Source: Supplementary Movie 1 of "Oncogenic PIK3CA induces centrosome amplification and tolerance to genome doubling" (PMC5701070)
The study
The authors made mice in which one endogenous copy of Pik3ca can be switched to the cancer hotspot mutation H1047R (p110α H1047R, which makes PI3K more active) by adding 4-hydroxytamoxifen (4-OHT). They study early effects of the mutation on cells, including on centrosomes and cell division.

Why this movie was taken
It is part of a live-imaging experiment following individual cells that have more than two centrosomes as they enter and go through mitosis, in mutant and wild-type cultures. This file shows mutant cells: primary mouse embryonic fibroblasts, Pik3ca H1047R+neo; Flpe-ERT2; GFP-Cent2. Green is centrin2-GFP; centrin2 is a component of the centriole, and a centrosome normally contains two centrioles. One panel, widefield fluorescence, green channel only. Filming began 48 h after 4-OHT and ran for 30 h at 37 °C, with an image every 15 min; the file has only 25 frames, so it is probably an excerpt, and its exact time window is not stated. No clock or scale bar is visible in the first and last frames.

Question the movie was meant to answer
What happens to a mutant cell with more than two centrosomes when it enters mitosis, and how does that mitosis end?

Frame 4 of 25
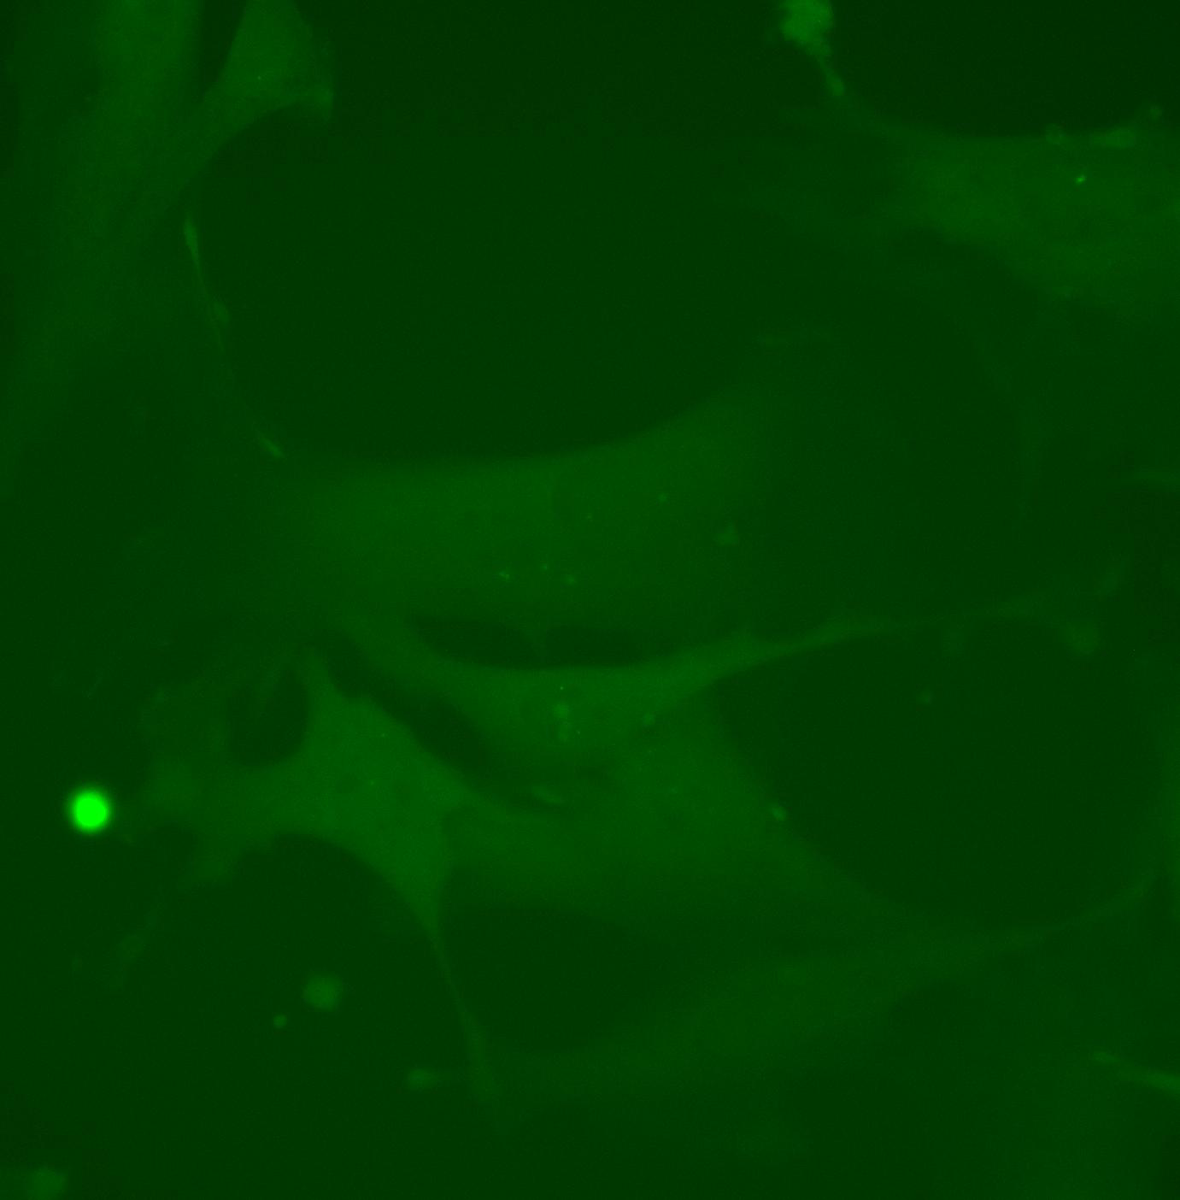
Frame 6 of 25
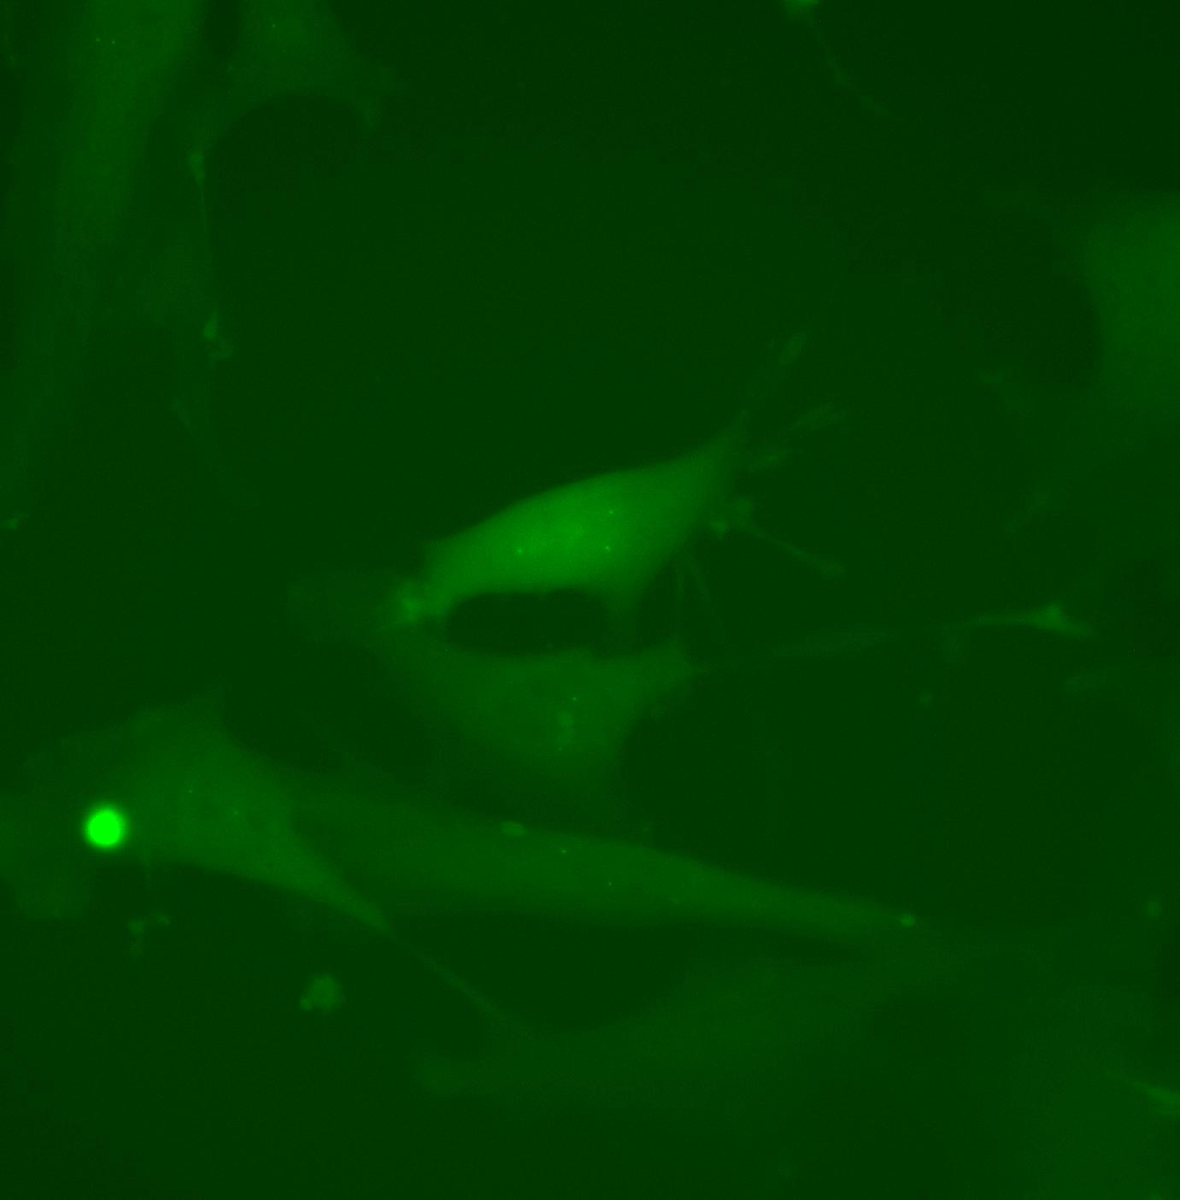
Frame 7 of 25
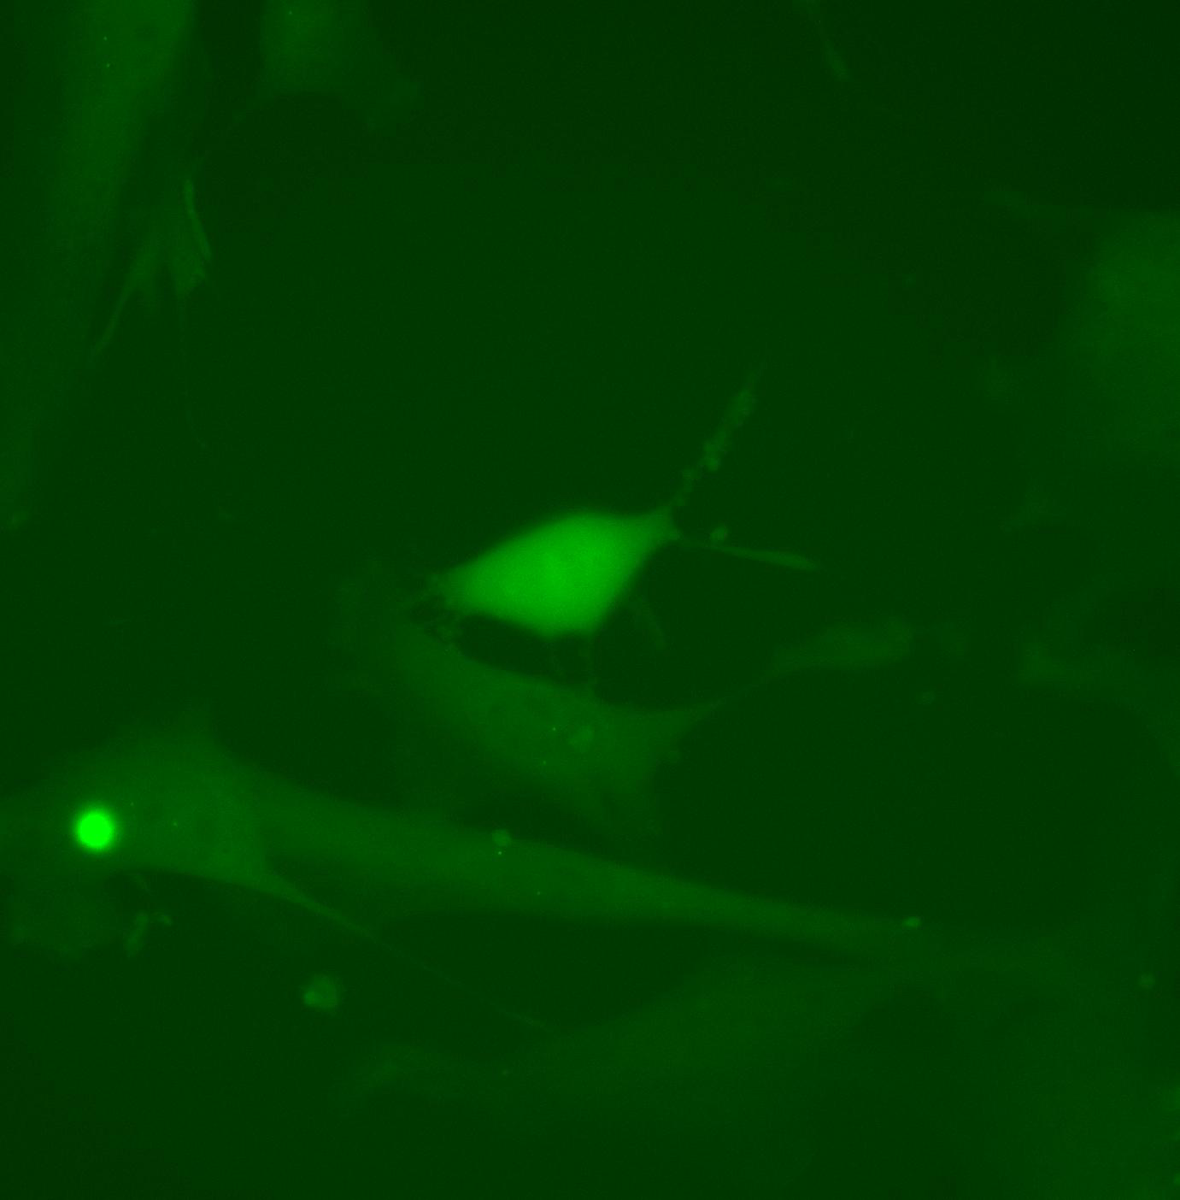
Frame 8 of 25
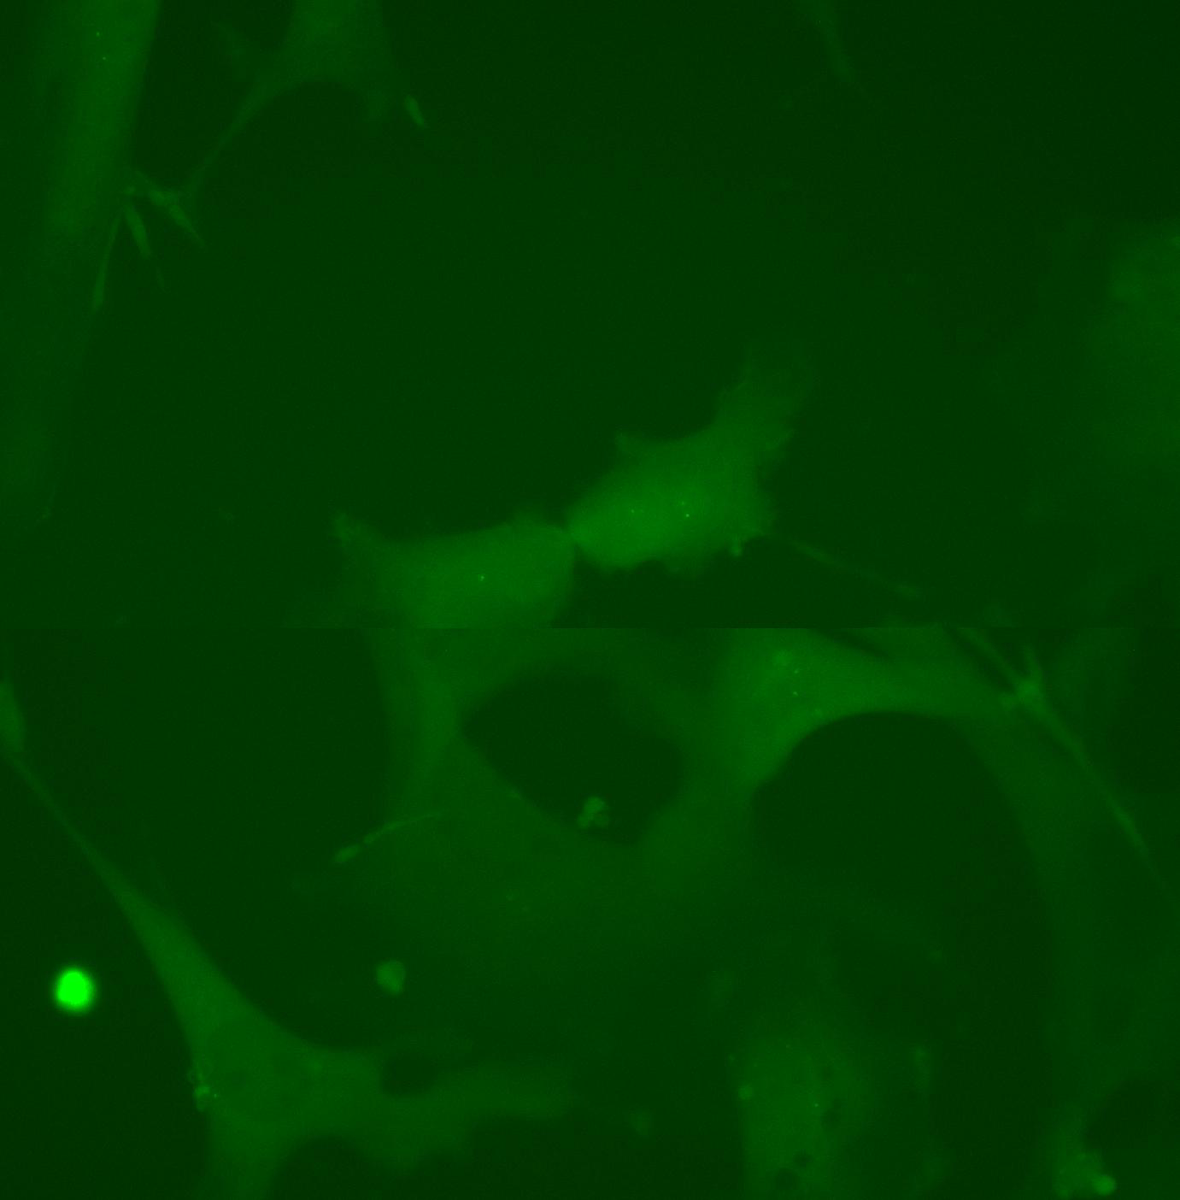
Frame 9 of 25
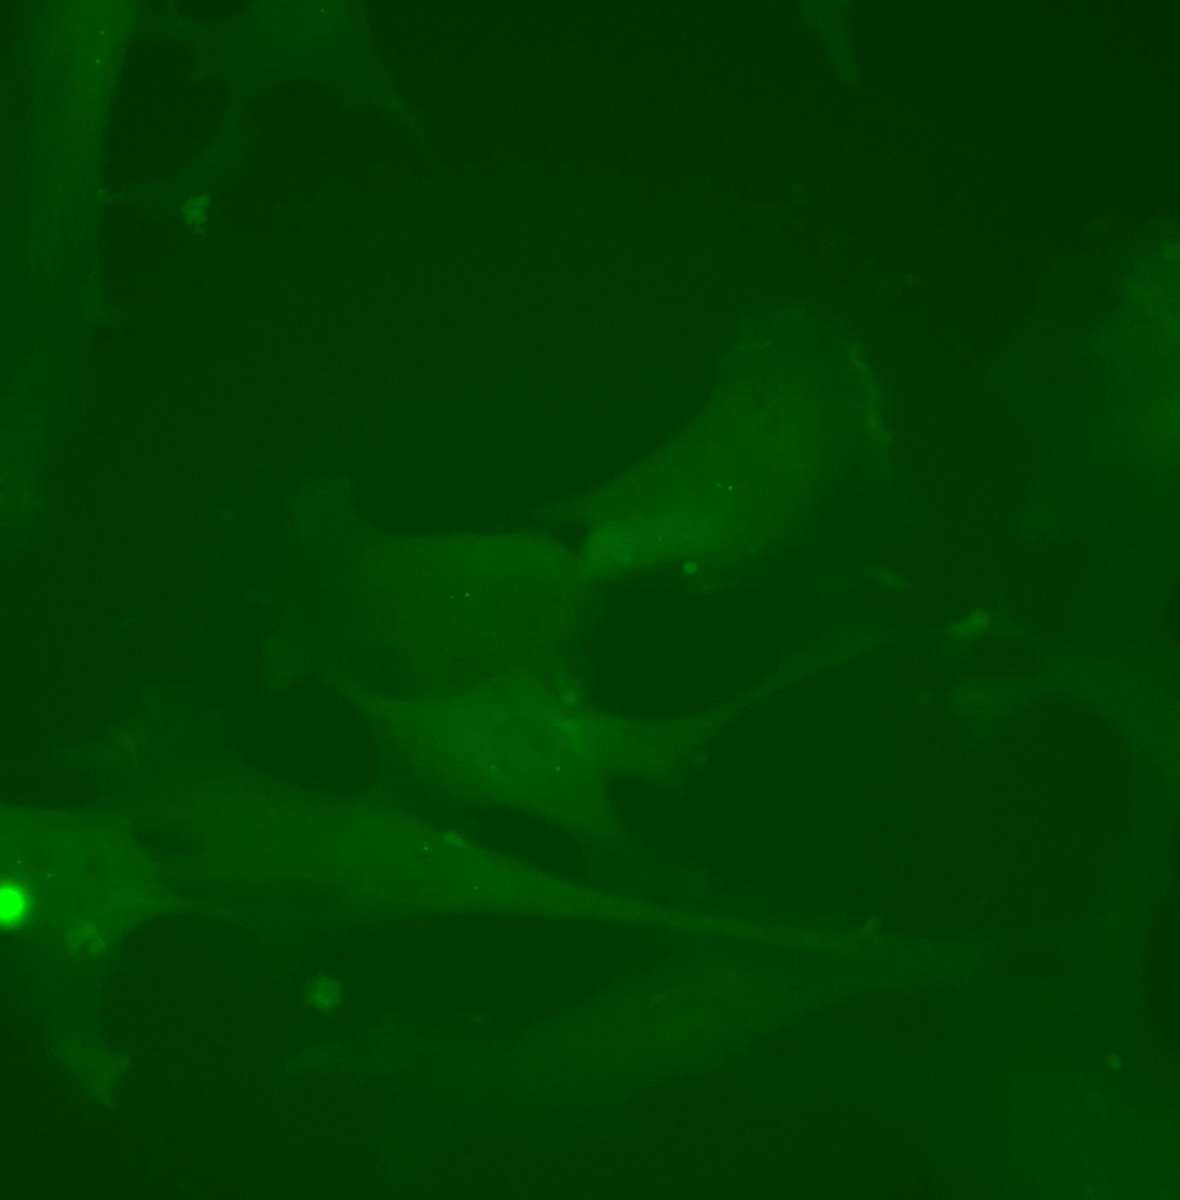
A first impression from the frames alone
Extra centrosome appears to pass whole to one daughter (four centrin2-GFP puncta against two) in a two-way division. Seen: six sharp puncta in the mother before rounding (frames 3-5), then three separated foci at early rounding, one toward one end and two toward the other (frame 6). After division the right daughter repeatedly shows up to four puncta (frames 10, 14, 17, 21) and the left shows a pair. Known: cells often cluster extra centrosomes into two poles. Inference: two centrosomes shared a pole and went to one daughter, so a single division would produce one cell with a normal set and one that keeps the amplification. No spindle, metaphase or anaphase is visible, and this is one cell.

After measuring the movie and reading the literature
Extra centrosome may go to one daughter
In one dividing cancer-mutant mouse cell with about three centrosomes (the structures that organise chromosome separation), one daughter shows up to four centriole-like spots and its sister at most two clear ones, an uneven sharing already documented in other cells with extra centrosomes.

The tests that would settle this cannot be run on these files: there is no z-stack, second centriole marker, spindle or chromosome label, and no wild-type movie. One test that could be run leans against a clean four-to-two split: summed spot brightness is 1.58 times higher in the right daughter (median), and nearly equal in frames 10-13. What follows concerns one division.

A cell normally enters mitosis with two centrosomes, each of two centrioles, and gives one to each daughter. A cell with a third can still divide in two by gathering them at two poles. Did the extra one here go whole to one daughter?

The mother shows five secure centrin2 spots before rounding; the first reader's sixth may be a vesicle. At early rounding there are three foci, one left and two right. Frame 8 is spliced; the real image, frame 24, shows one focus in the left daughter and two groups in the right. With one detection rule for both cells, the right daughter has more spots in 13 of 14 frames and ties in one; it has four in 6 of 14, and the left never more than two. Noise is not the source: one detection in 95,300 square pixels of empty cytoplasm. But the left cell shows none in two frames, so spots can be missed; a possible third left spot appears in frames 14-16, and its bright spot could hide two centrioles.

I put a 2:1 share in this cell at 65%. Cause, mechanism, link to the mutation and fate of the daughters are untested. Three whole centrosomes on two occupied poles can only divide 2:1, so nothing special need be invoked.

The source paper shows this very cell in Supplementary Fig. 10. Its mitotic arrows (one left, two right) agree; its final arrows (two left, one right) read the opposite way, apparently marking single spots on one side and a cluster on the other. The figure also seems to swap two panels relative to the movie. Neither text nor Figs 3 and 5 counts centrosomes per daughter.

Movie 3 is unequal in three of four frames and equal in one, in a crowded field; Movie 2 cannot be counted.

The nearest paper, Baudoin and colleagues (PMC7250578), counted GFP-centrin in sisters of newly tetraploid cells, found unequal and equal sharing without strong preference, and followed the fates. What remains new is a single likely example in a different cell type.

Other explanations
1. Left daughter holds three or more centrioles, hidden by overlap or depth. 0.23. For: brightness imbalance, near-equal flux in frames 10-13, spots at frames 14-16, zero left spots detected in frames 18-19. Against: three mitotic foci, single left focus in frame 24, round bright spot (weak evidence).
2. Some right-daughter spots are vesicles or centrin aggregates. 0.08. For: debris nearby, no second marker. Against: about 3 px wide v 8.7 px for debris; they form two pairs at frame 21; fixed mutant cells show Cent2 dots with gamma-tubulin (Fig. 3a, Suppl. Fig. 6f).
3. Right daughter's centrioles merely disengaged or duplicated sooner. 0.03. Against: two groups already at frame 24.
4. Noise, compression or splicing. 0.01.

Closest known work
Nearest: PMC7250578 (Baudoin 2020, eLife; opened). Same: GFP-centrin spots counted in both daughters of two-way divisions; asymmetric clustering gives one daughter a single normal centrosome and the other the extras, without strong preference over symmetric; daughters' fates followed. Differs: newly tetraploid DLD-1 and p53-null RPE-1, four centrosomes, 3:1. Left as new here: only a single likely 2:1 example in a Pik3ca H1047R primary fibroblast.
PMC10413984 (2023 review; opened): asymmetric clustering as an accepted route to losing extras after genome doubling.
PMC4536468 (2015, eLife; opened): unequal centrioles per pole by Sas-6 depletion, too few rather than too many.
PMC5701070 (source; opened): clustering shown, inheritance not scored.
PMC5748979, PMC7272426: search abstracts only, not opened.

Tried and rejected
Summed flux as a centriole count: equivocal, leans against a clean 4:2. Count restricted to hand-picked spots: replaced by a common rule. Elongation of the left bright spot: weak, since single and merged spots overlap in range. Foci in frame 7: none detected. Movie 2 counts: too crowded and seamed. Spliced frame 8 replaced by frame 24. Literature searches found nothing closer than PMC7250578.

